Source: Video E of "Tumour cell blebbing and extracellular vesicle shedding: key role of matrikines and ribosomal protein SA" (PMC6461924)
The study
The authors ask whether elastin degradation products (EDPs, fragments of extracellular matrix) affect the shape, surface blebbing and extracellular vesicle release of cultured human tumour cells, and which receptor and signals are involved.

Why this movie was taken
It appears to be the condition without EDPs in a set of four (Videos E to H: without or with EDPs, each without or with EGCG, a green tea polyphenol); its caption mentions no EGCG. The cells are human HT-1080 fibrosarcoma cells transfected with GFP-Hsp90 (green, showing where the tagged Hsp90 protein is). Single panel, live imaging on a heated stage with 5% CO2; the caption says spinning disk microscopy. The general methods give a 63x objective and Z-stacks about every 22 s for 20 min, but it is unsure that this applies here. No clock or scale bar is visible in the frames supplied. One text citation of Video E concerns cell-to-cell communication, which does not match this caption.

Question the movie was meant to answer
How do the shape, surface and GFP-Hsp90 signal of these cells behave over time when no EDPs are added?

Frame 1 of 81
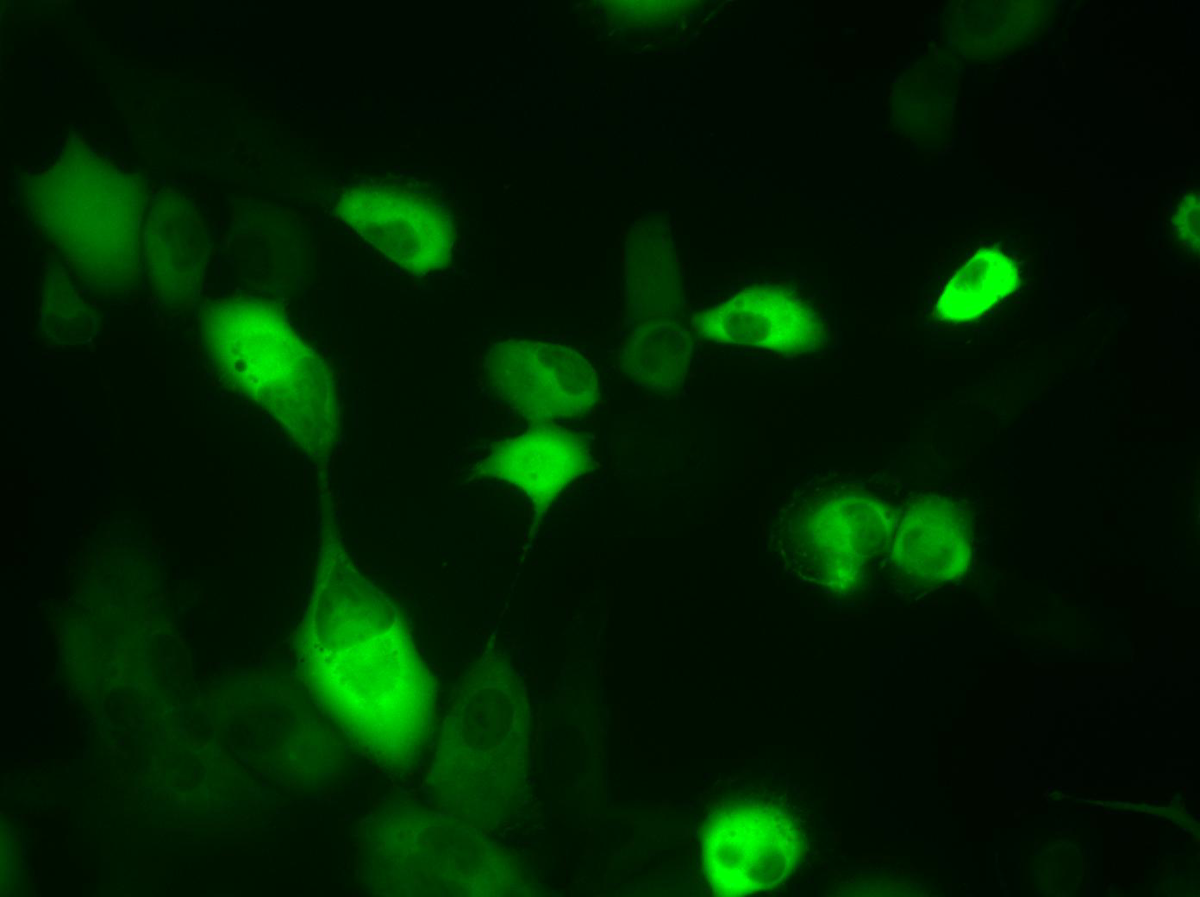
These HT-1080 fibrosarcoma cells are anchored and polarised, with actin-driven protrusion and adhesion at their tips working against strong actomyosin contraction. Many are spindle-shaped or angular with concave edges between pointed corners, as expected of cells pulling on anchored tips, and several bodies are compact rather than broadly spread. GFP-Hsp90, a mainly cytosolic chaperone that stabilises kinases and other signalling proteins, fills the cell bodies and is weaker in most nuclei, which appear as dimmer ovals. Brightness differs greatly between cells, probably because transfection gave unequal expression, though thickness and focus also contribute.

One angular cell in the centre extends a thin, beaded process to the tip of a neighbour, and a thicker tapering link joins two large cells. These could be intercellular bridges, retraction fibres or remnants of division; a still image cannot show whether their cytoplasm is continuous.

Blebs form when pressure pushes membrane off a weakened cortex, and they can be retracted or, in some cases, shed as vesicles. The study asks whether EDPs promote this; here, apparently without them, the movie should show how much occurs anyway. Most outlines are smooth, but a few rounder cells have fringed margins and the small part of a cell visible at the field edge is lobed, so the cells are not uniform. One still image cannot tell a bleb from a fixed lump.

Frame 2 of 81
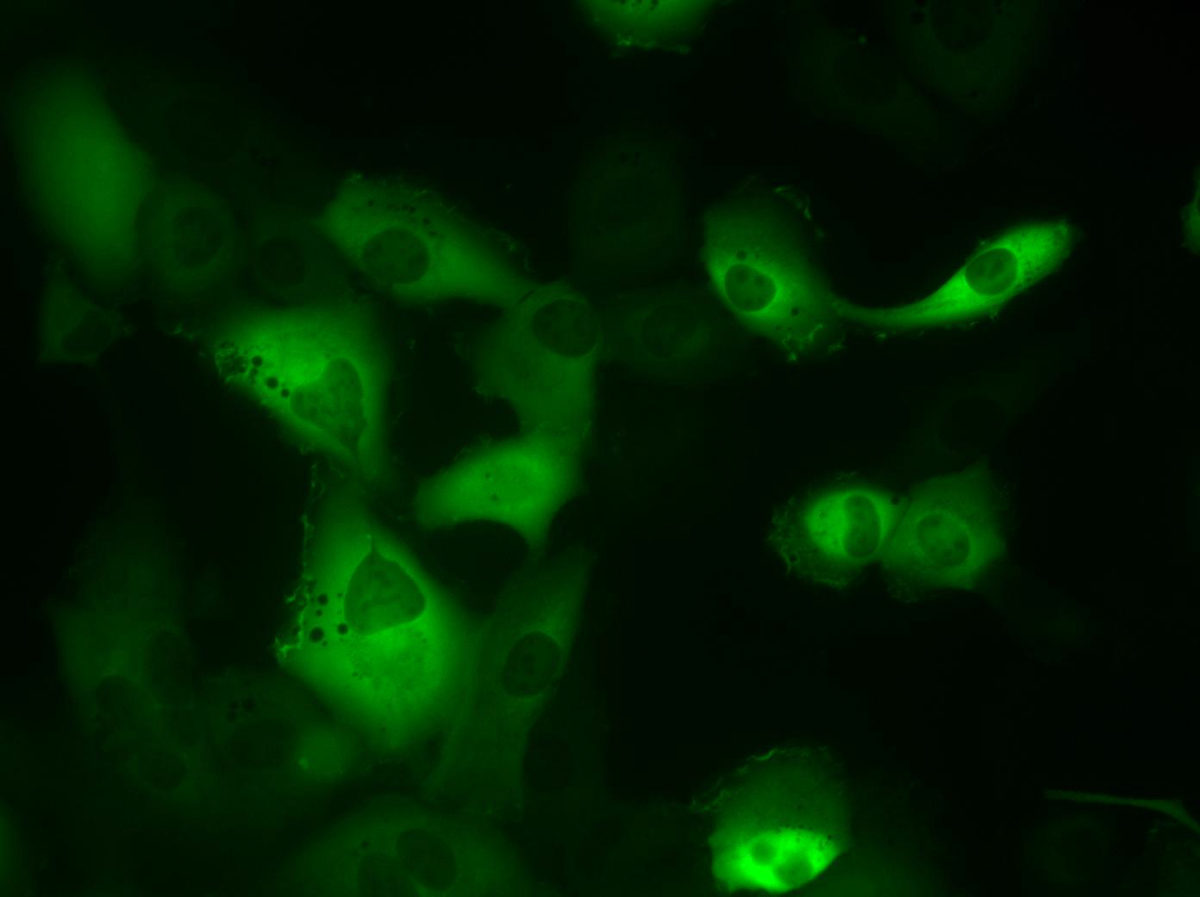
The cells are now broad, well spread and ruffled, but this is not a change that can be read as spreading. Nearly every cell differs from the previous frame at once, in outline, contacts and GFP-Hsp90 brightness, while the field itself has not moved. Such wholesale remodelling cannot be one ordinary time step, so the two frames do not follow one another directly and this frame is the better starting state. The bodies look dimmer, as expected when the same GFP-Hsp90 lies in a thinner cell.

Curled, bright folds line several free edges, notably on the two large linked cells and the cell beside the lower edge. They look more like actin-driven ruffles than round, pressure-driven blebs. Dark, round compartments that exclude Hsp90 sit just behind these edges. They are probably macropinosomes, fluid-filled vesicles made when ruffles close, but lipid droplets or other vacuoles are possible.

Contacts are close in this state. The bright central cell lies against the dim cell above it, with only a short tapering corner toward the spindle-shaped cell below, and the long bright spindle cell reaches its neighbour with a tapering extension; continuity of cytoplasm remains unproven.

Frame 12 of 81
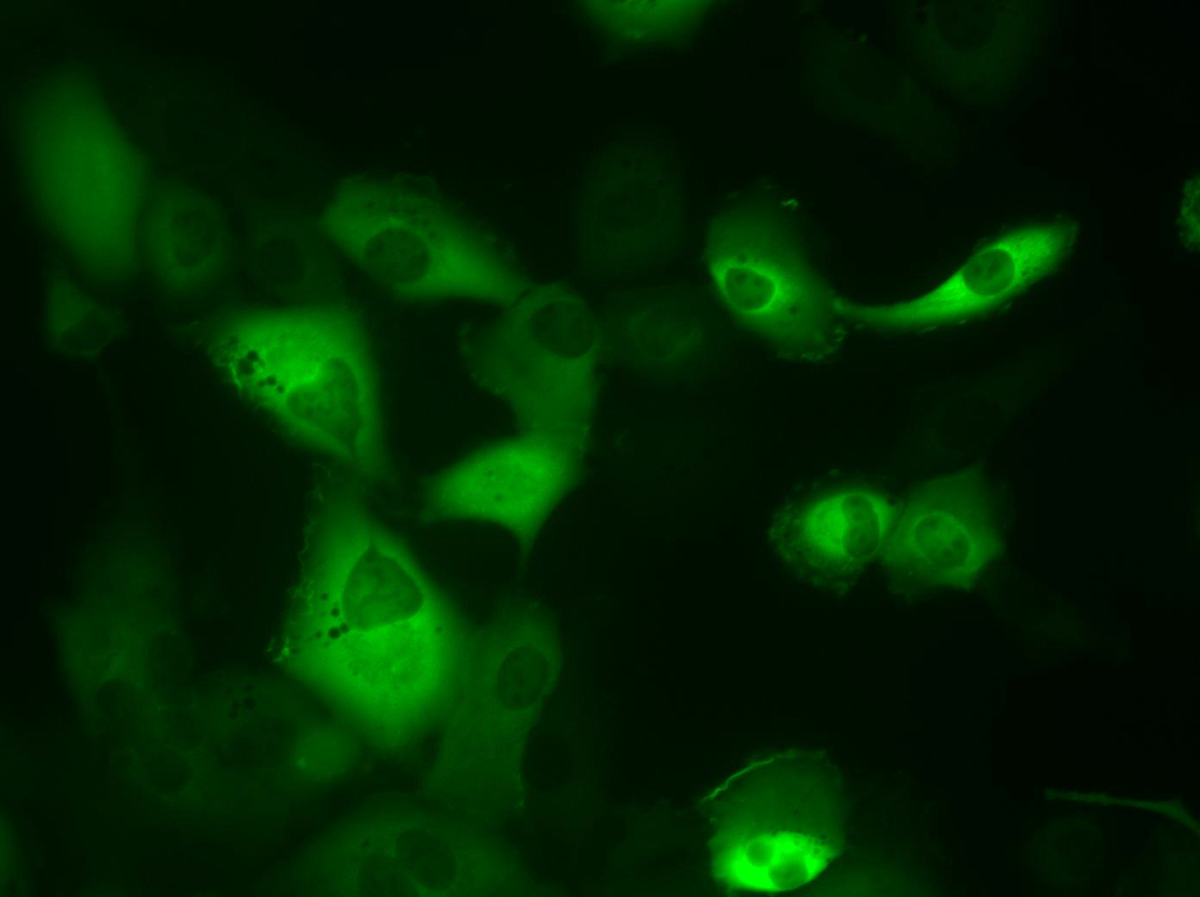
Two surface and shape changes occur here without added EDPs. First, the cell cut off by the field edge starts to bleb. Its margin is fairly smooth at frame 2, but by frames 5 and 6 rounded bulbs stand out from it, and from then on the lobes change from one frame to the next. Round bulbs that come and go this fast fit pressure-driven blebs better than ruffles; in other work one bleb cycle takes about a minute [PMC4632591]. No bulb clearly separates.

Second, a cell has lost its grip at one end. The dim spindle cell beside the large lower cell withdrew its pointed tip slowly until frame 9, then blunted over about two frames, and its nucleus shifted away from the lost tip. This suggests that stored actomyosin tension was released when an adhesion or cell contact failed. The brighter neighbour's tail narrowed to a fine point over the same period, so the two may have been attached.

In the large lower cell, Hsp90-excluding compartments moved from the ruffled edge toward the nucleus, and the largest lost roughly a fifth of its area between frames 3 and 6. This weakly favours macropinosomes losing fluid over lipid droplets. Beside the lower edge, curled folds became one continuous rim, consistent with a reorganising actin edge.

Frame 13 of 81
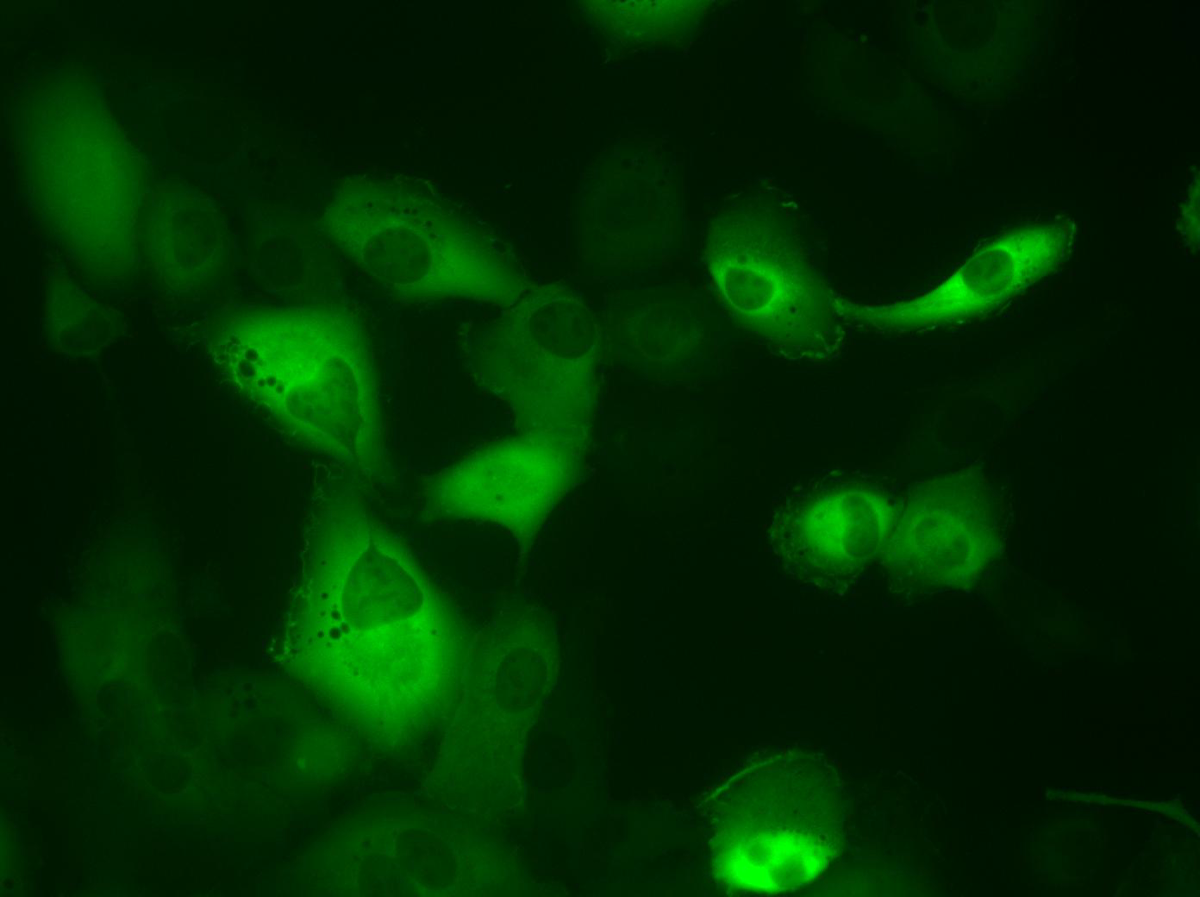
Most cells hold their shapes over this single step. The recoiled cell stays blunt and its nucleus has not moved back, so it shows no immediate re-extension, while the bright neighbour keeps its fine tail, presumably still anchored or under tension.

Ruffled margins and Hsp90-excluding compartments sharpen in several separate cells at once, including the two large cells and the pair joined by the tapering link. A small focus shift explains this better than a coordinated burst of ruffling or fluid uptake. The large lower cell now shows several extra small compartments between its ruffled edge and nucleus, probably vesicles that were already there, so counting them between these frames would mislead.

The curved rim of the cell beside the lower edge looks fainter and less crisp even as other edges sharpen, so this fold may stand at a different height or be remodelling. The empty background also rises evenly, which is not new Hsp90. The cell at the field edge keeps changing its lobed margin, as a blebbing cell would, but no other cell clearly rounds up or blebs, and no vesicle is seen leaving.

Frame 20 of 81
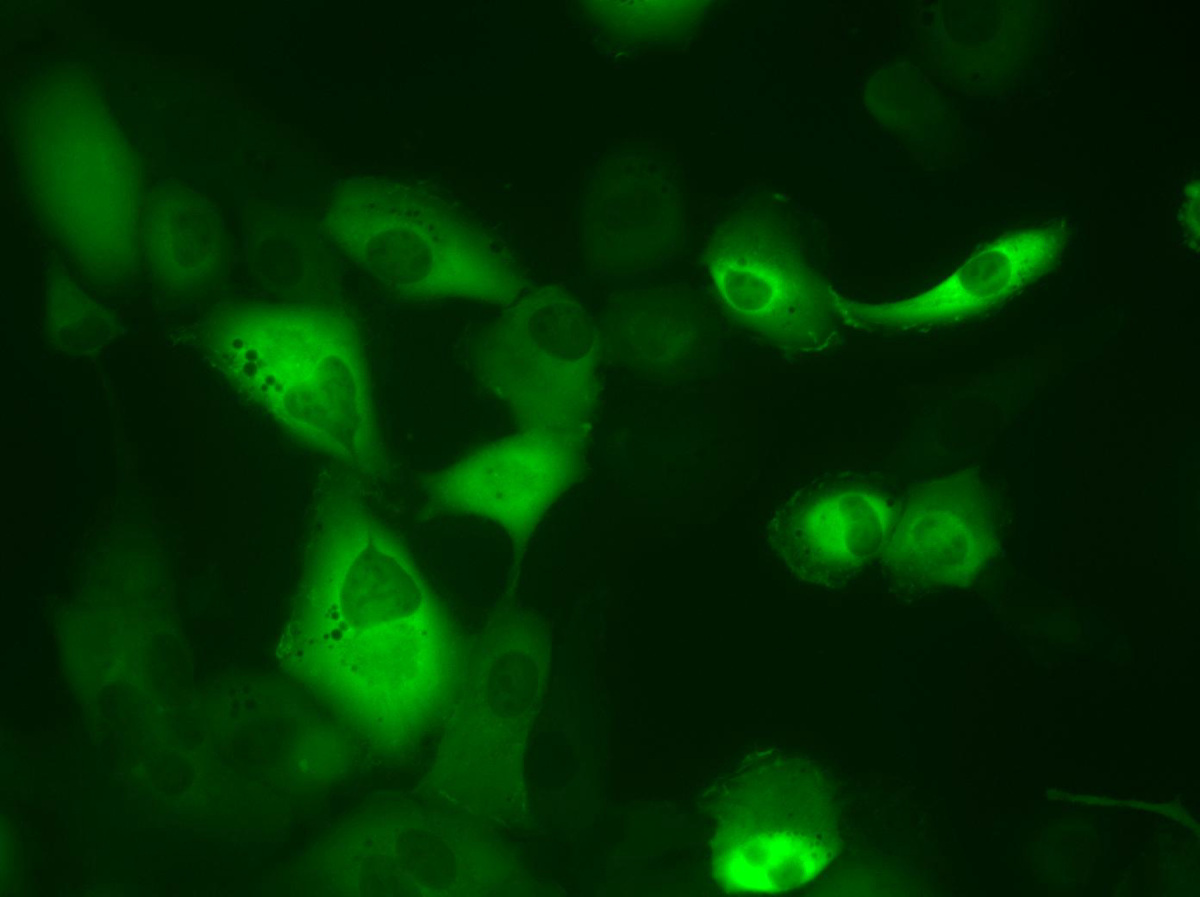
A second cell has lost its hold. Near the upper margin, a very dim, widely spread cell drew in the side away from its neighbour, slowly at first and then fastest around frame 16, and became a compact body with a smooth, rounded edge that then barely changed. Such a fast step, followed by rest, fits adhesion failure and actomyosin recoil. GFP-Hsp90 looks brighter there, even allowing for the raised background, probably because the same cytoplasm now forms a thicker body.

The bright cell's tail has become a distinct strand reaching the blunted end of the cell that recoiled earlier. This strengthens the case that they are attached, though overlap remains possible and nothing shows cytoplasmic exchange.

The cell beside the lower edge lost its long curled rim, leaving short folds at its top, as expected if the ruffle collapsed or was remodelled. Fringes also faded on other cells, so focus may contribute. The large cells keep their Hsp90-excluding compartments, so rapid emptying looks unlikely. The cell at the field edge goes on blebbing, with rounded lobes that change from frame to frame, but no vesicle is seen to leave it.

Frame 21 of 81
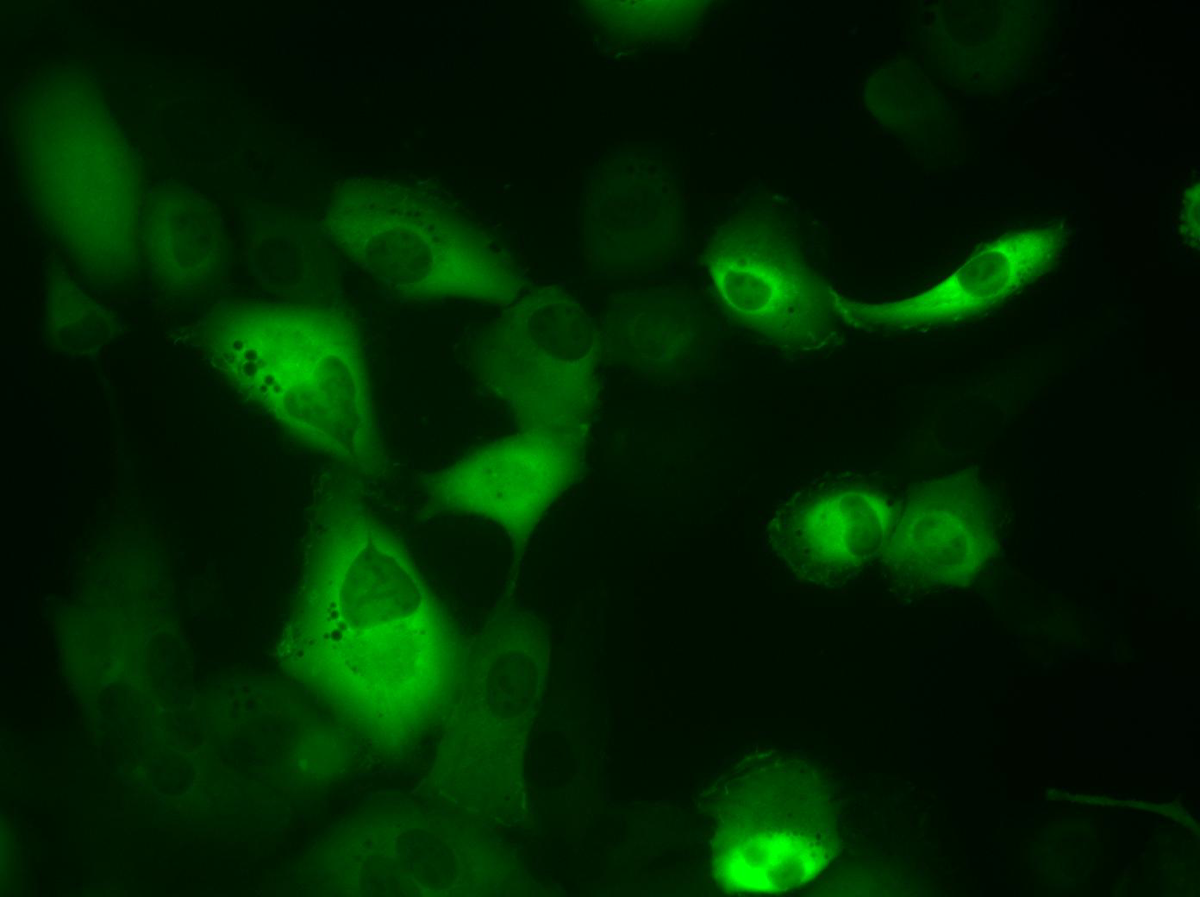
Almost all the cells hold their shapes over this step, so their adhesion and contractile tension stay roughly balanced on this short timescale. The compact cell near the upper margin stays drawn in, and the strand between the bright cell and the blunted cell persists, without showing whether their cytoplasm is shared. The long spindle cell keeps its tapered end against its neighbour, where short GFP-Hsp90-bright folds barely shift; this fits a slowly remodelling ruffled edge better than rapid blebbing.

The faintest cells dim along with the empty background by the same amount, so this is an imaging change rather than loss of Hsp90. The large cells keep their Hsp90-excluding compartments in place.

The cell cut off by the field edge is the exception. Its margin carries small rounded lobes in both frames, but they are not the same lobes: some shrink and others swell within the single step. That speed and shape make them blebs rather than ruffles seen end-on, so this cell blebs without added EDPs. None visibly detaches.

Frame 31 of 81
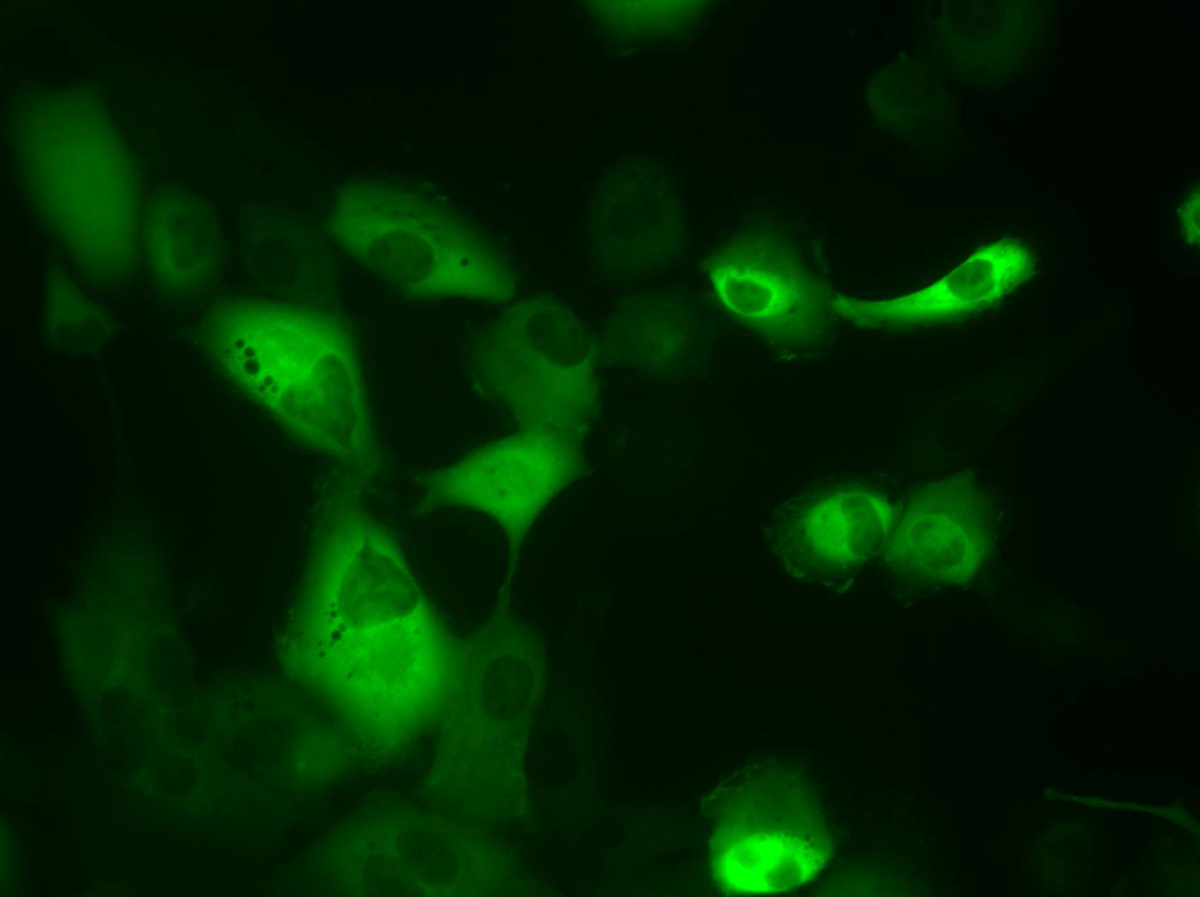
The long spindle cell has lost its hold at its free end. That tip shortened only slightly through most of the interval, then recoiled late into a blunt, brighter end while the nucleus shifted toward the neighbouring cell. A slow prelude followed by a fast step again fits adhesion failure under actomyosin tension, and the same GFP-Hsp90 packed into a thicker end probably explains the brightening. The opposite, tapered end stayed beside its neighbour, so that anchorage was probably the stronger one. The neighbour raised a thin fold on its flank, probably a ruffle.

In the upper central cell, an Hsp90-excluding compartment moved from near the edge toward the nucleus over several frames and became smaller and rounder. This favours an endocytic vesicle such as a macropinosome losing fluid, though a lipid droplet carried along microtubules could move similarly and focus affects apparent size. The same cell's blunt end has drawn slightly back from the dim cell beside it. The strand to the blunted cell persists. The cell at the field edge keeps putting out and taking back blebs, and none visibly detaches.

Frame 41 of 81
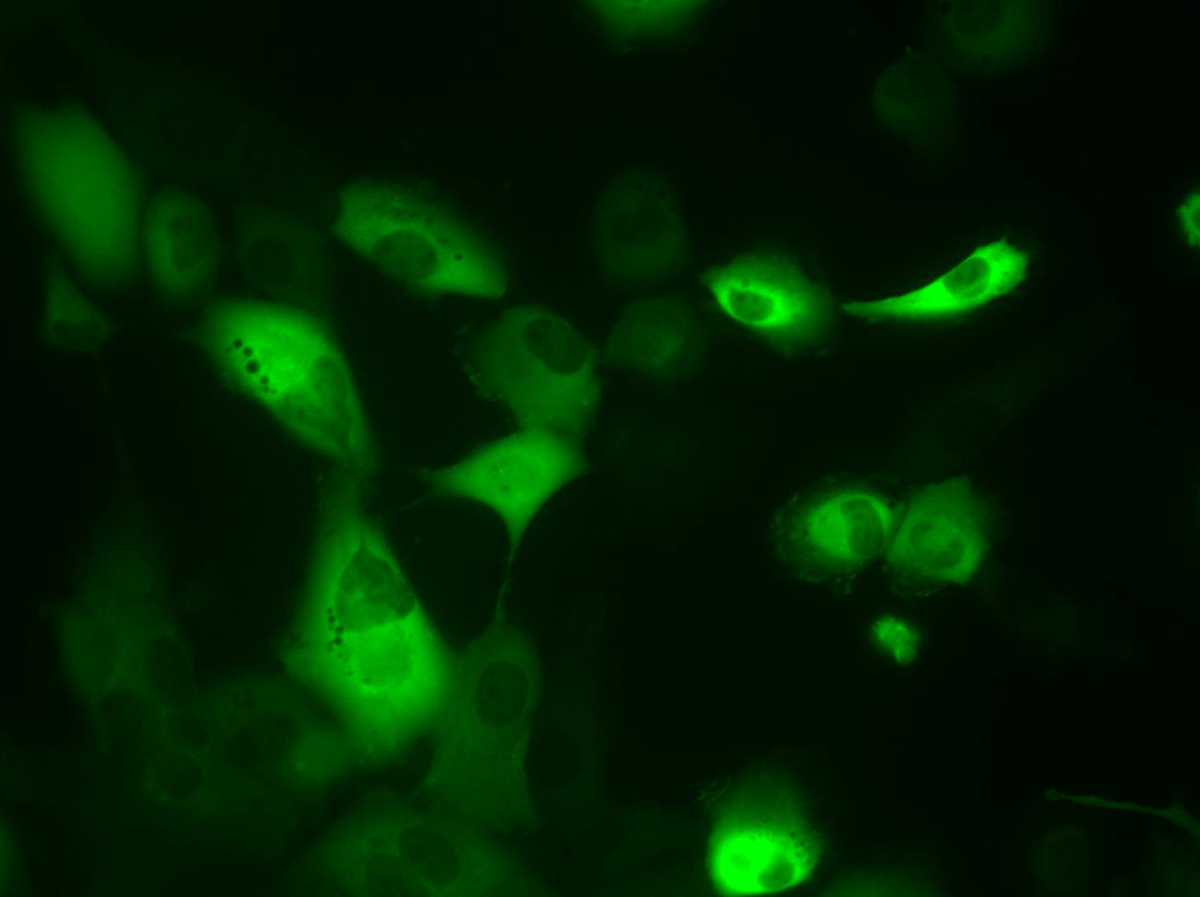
A lumpy, GFP-Hsp90-containing body about the size of a nucleus has settled beside the touching pair. It was first only a faint haze, then a blurred spot, and sharpened into lobes without any stalk or bud from the neighbouring cells. This sequence suggests that it sank through the medium into focus rather than being shed here. It is probably a blebbed, dying cell or a large fragment, far bigger than a typical extracellular vesicle; its source is unknown.

The long spindle cell's recoiled end has regained pointed corners and fine spikes, suggesting renewed protrusion and adhesion after the tension release. Its opposite tail thinned and drew slightly away from the neighbour, whose flank fold disappeared, as a transient ruffle would. The left cell of the pair briefly raised brighter marginal folds, which broke into small spots.

The bright central cell has narrowed its left corner, leaving thin strands that resemble retraction fibres. The large cells keep their Hsp90-excluding compartments, so these are long-lived.

